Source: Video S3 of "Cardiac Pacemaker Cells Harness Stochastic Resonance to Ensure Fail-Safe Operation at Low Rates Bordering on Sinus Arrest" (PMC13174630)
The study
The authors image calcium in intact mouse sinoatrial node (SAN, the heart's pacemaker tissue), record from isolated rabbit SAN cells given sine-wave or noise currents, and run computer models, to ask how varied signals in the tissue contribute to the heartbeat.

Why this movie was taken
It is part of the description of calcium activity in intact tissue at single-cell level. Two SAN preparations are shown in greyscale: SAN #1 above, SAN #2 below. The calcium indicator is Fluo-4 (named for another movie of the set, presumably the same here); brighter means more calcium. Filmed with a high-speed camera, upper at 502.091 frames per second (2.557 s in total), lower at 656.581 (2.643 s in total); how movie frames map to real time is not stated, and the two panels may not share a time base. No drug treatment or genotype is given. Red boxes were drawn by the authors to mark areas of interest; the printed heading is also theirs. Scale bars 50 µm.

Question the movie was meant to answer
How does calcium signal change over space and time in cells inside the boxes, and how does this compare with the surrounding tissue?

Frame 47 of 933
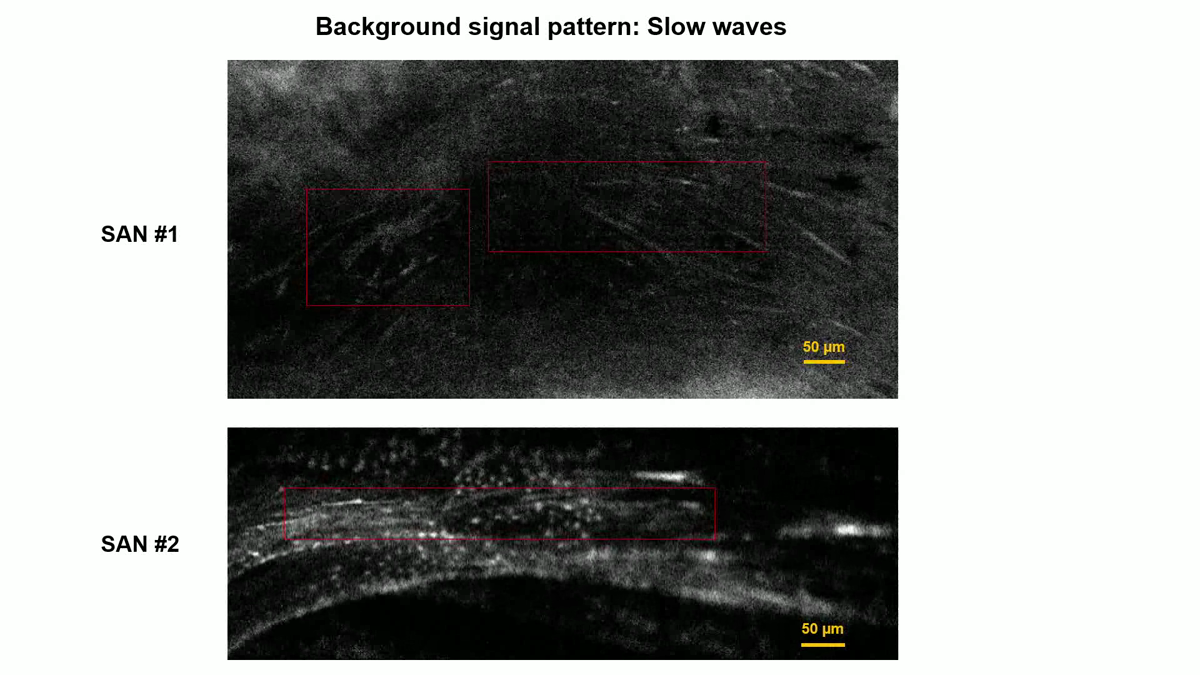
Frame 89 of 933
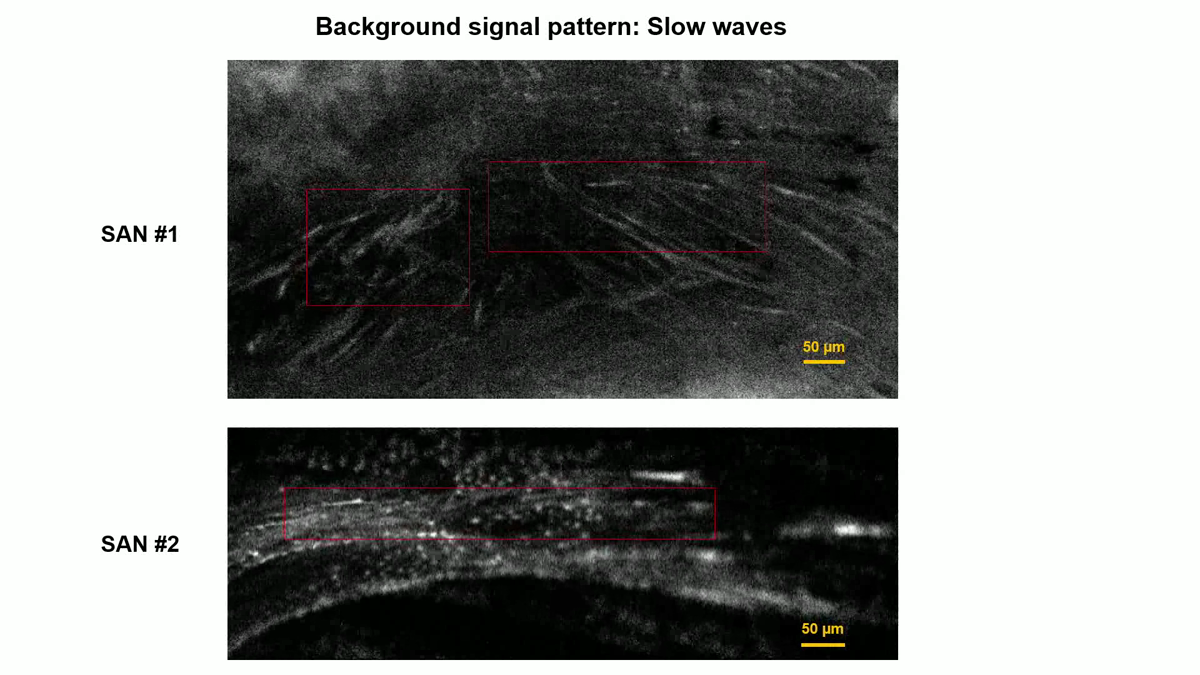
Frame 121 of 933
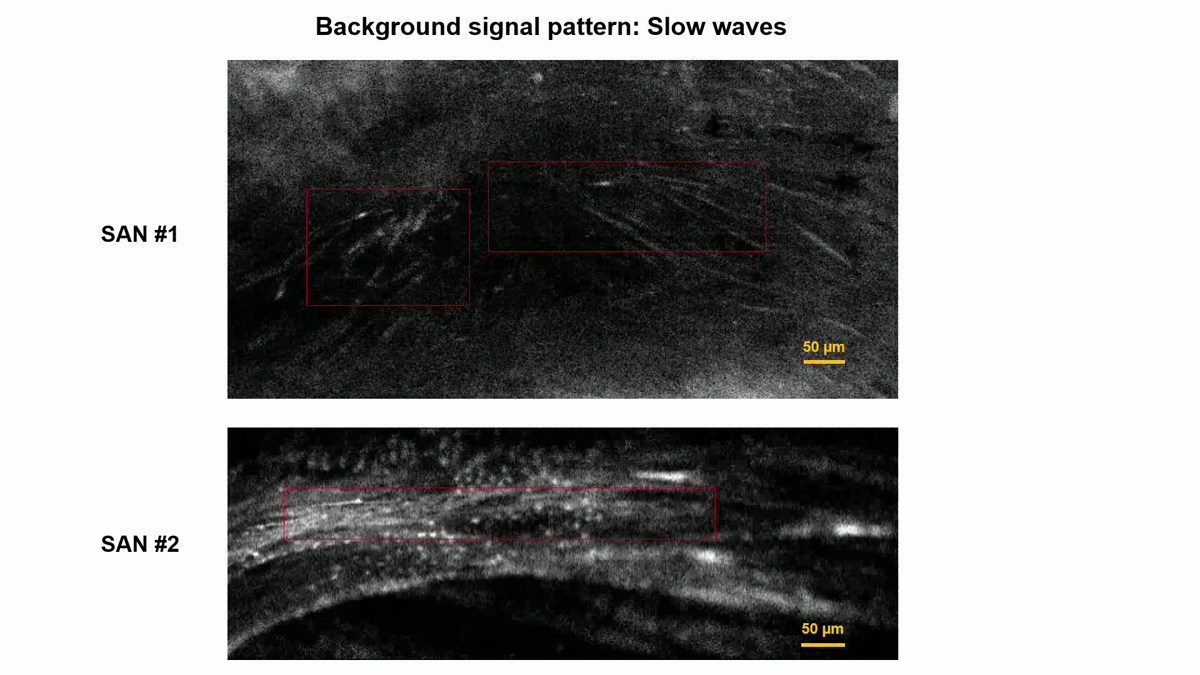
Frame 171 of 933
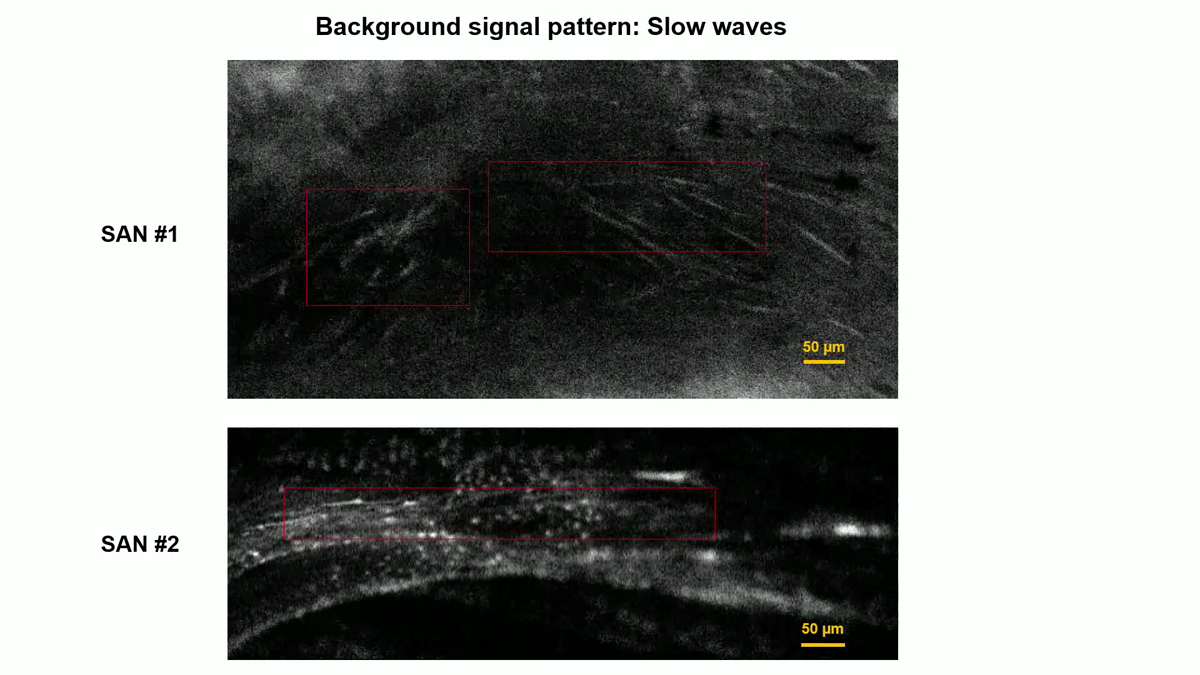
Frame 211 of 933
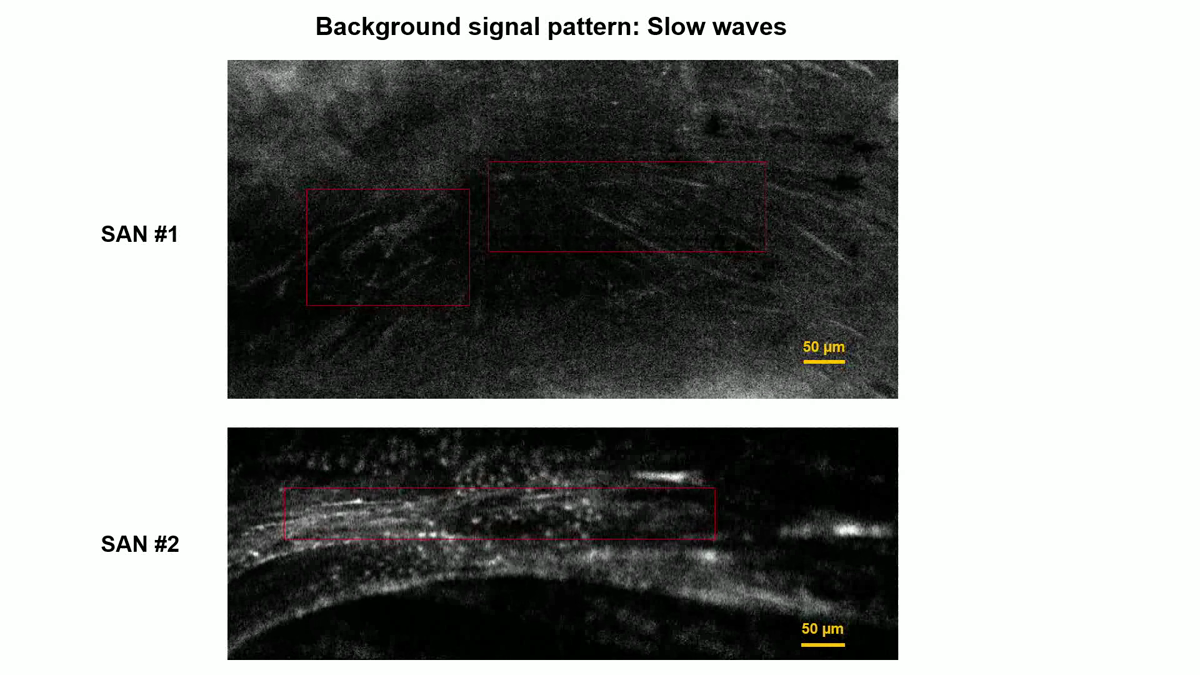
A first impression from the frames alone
A streak fires close to once per two beats, with what looks like a phase slip rather than free drift. Seen: it lights near 29, 83, 127, 179, 229, 285, 343, 393, 453, 515, 577, 635 and 687. Set against the listed beat peaks, it falls at about 0.86 of the cycle in the first two events, stays near 0.56-0.62 from 127 to 285, moves on through about 0.65-0.86 to 0.14 at 515 and 0.40 at 577, then settles near 0.5. Twelve of 13 events lie between 0.4 and 0.86 of the cycle. Inference: this resembles noisy 2:1 locking to the node with one slip, during which intervals lengthen to 60-62 frames. My earlier wording, a rhythm simply drifting through the beat, may be too weak. Caveats: event times are rough, events are few, and beat glow may hide those near the peak.

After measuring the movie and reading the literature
One pacemaker cell flashes near half rate, unlocked
In one mouse heart-pacemaker preparation, one thin cell flashed with calcium 13 times in about 26 heartbeats without measurable locking to them, while four other spots in the same view tightly followed every second beat.

In one mouse sinoatrial node preparation, one thin curved cell outside the authors' boxes flashed 13 times in about 26 beats. The first reader proposed noisy 2:1 locking with one slip. The flashes are real. Locking is not supported, though with one cell and 13 events weak coupling cannot be ruled out, and the deciding tests (a longer recording, voltage, gap-junction block) cannot be run here.

What is seen. Averaging the listed frames draws out a clean streak; all 13 peaks fall within two frames of the reader's, and displaced masks rarely show such peaks. The panel replays from about frame 690, so nothing later is new data.

The cell's interval is 2.05 +/- 0.05 beats. Its beat phase clusters no better than its own shuffled intervals (p 0.21-0.38), and a late flash is not followed by a shorter interval. By peak-to-peak phase 10 of 13 events, not 12, lie where the reader put them, and the phase goes on moving at the end.

The most telling comparison is within the panel. Four of four spots with a large transient on every second beat pass the same tests, with phase ranges of 0.11-0.18 beat against 0.92 for the streak. Simulated locking with the streak's jitter almost never ranges so far.

What goes against this. The tests are weak: they catch simulated locking in only 6-14% of runs when coupling is weak and about 60% when it is full. In two of six other masks or smoothings the clustering p value falls to 0.07-0.08. An early sign of free drift, positive correlation between successive intervals, shrinks to about zero in some versions and is dropped.

Elsewhere, Video S2 has beat-following 2:1 spots but no second free near-half-rate cell among 30 spots; SAN #2 gave none in 20; S5 is too short; S1 and S6 were only viewed.

What is untested. The flash is short, about as wide as beat transients, whereas one boxed wave cell lasts three to four times longer and propagates. That resembles the authors' 'incoherent firing', but single events are patchy and 3 of 13 have a clear end-to-end lag, so local release remains possible. Cell type and cause are unknown.

The paper names this class but, in what I read, not this cell or its phase. Cells at their own rates in intact node are already recognised. This is one more example of a known kind.

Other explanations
Rivals on timing:
(1) 2:1 locking, noisy, with one slip (the reader's): 0.12 in all, nearly all of it weak coupling. For: ratio 2.05 +/- 0.05 includes 2; the first nine events stay within about 0.35 beat; tests have little power against weak coupling. Against: range 0.92 beat, no restoring slope, and 4 of 4 same-panel controls behave differently.
(2) Another dependence on the beat, or timing too poor to judge: about 0.15.
(3) Artefact (noise, compression, motion): under 0.03. Counting events past frame 690 would be one, as they are replays.
(4) Firing hidden in beat glow: under 0.05 (no rise at 5 bare beats).
On what the flash is (a separate question, untested):
(a) AP-like 'incoherent firing', about 0.55: short, nearly whole-length. Against: patchy onset in single events, 3 of 13 with a clear end-to-end lag, no voltage.
(b) Multifocal or fast local release in a cell that need not fire APs, about 0.3: patchy onsets, variable amplitude.
(c) Non-myocyte, about 0.15: thin shape, no marker.

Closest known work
Nearest opened: PMC13174630 (the source), which reports incoherent AP-like firing and rhythmic slow signals as classes in the same tissue. Left as new: one more example, in a movie labelled slow waves, with its rate ratio and a failed locking test.
PMC9780451 (opened): in intact SAN many cells generate APs of different rates and rhythms or do not fire, citing Bychkov 2020; same kind, no beat-phase test in the passages read.
PMC9665107 (Bychkov 2020): tried, not in the open collection; known only through citing papers.
PMC7641277 (Fenske 2020, opened): intact mouse SAN Ca waves and subthreshold Ca in nonfiring cells, phasic and tonic entrainment; such signals rare in wild type; no half-rate cell in the passages read.
PMC8259512 (Grainger 2021, opened): isolated mouse SAN cells with tonic, irregular and burst firing; not phase in tissue.
PMC13037587 (opened): cites asynchronous Ca transients in the node; its measurements are of ATP and Ca, not this.
PMC10150214 (opened): review of heterogeneous signals and mutual entrainment.

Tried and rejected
Events past frame 690: replay. Locking by R, 2:1 phase, window count, phase-dependent interval and restoring slope: none significant, with low power for weak coupling. Positive serial correlation as evidence: dropped, since it depends on the timing measure. Beat-evoked hidden firing: not seen (5 beats). A single propagating wave with fixed direction: no steady lag. A second free cell in S2: candidate (669,197) gave R 0.79, then 0.97 with local subtraction and cleaner beat times, so locked. SAN #2 search: no near-half-rate train in 20 spots, and this search had no positive control there. S5 traces: too few beats, noisy. S6 measurement failed (memory) and was not repeated. Scale-bar detection failed, so micrometres are rough. Side lead, not pursued: two spots 17 px apart give large transients on opposite alternate beats.

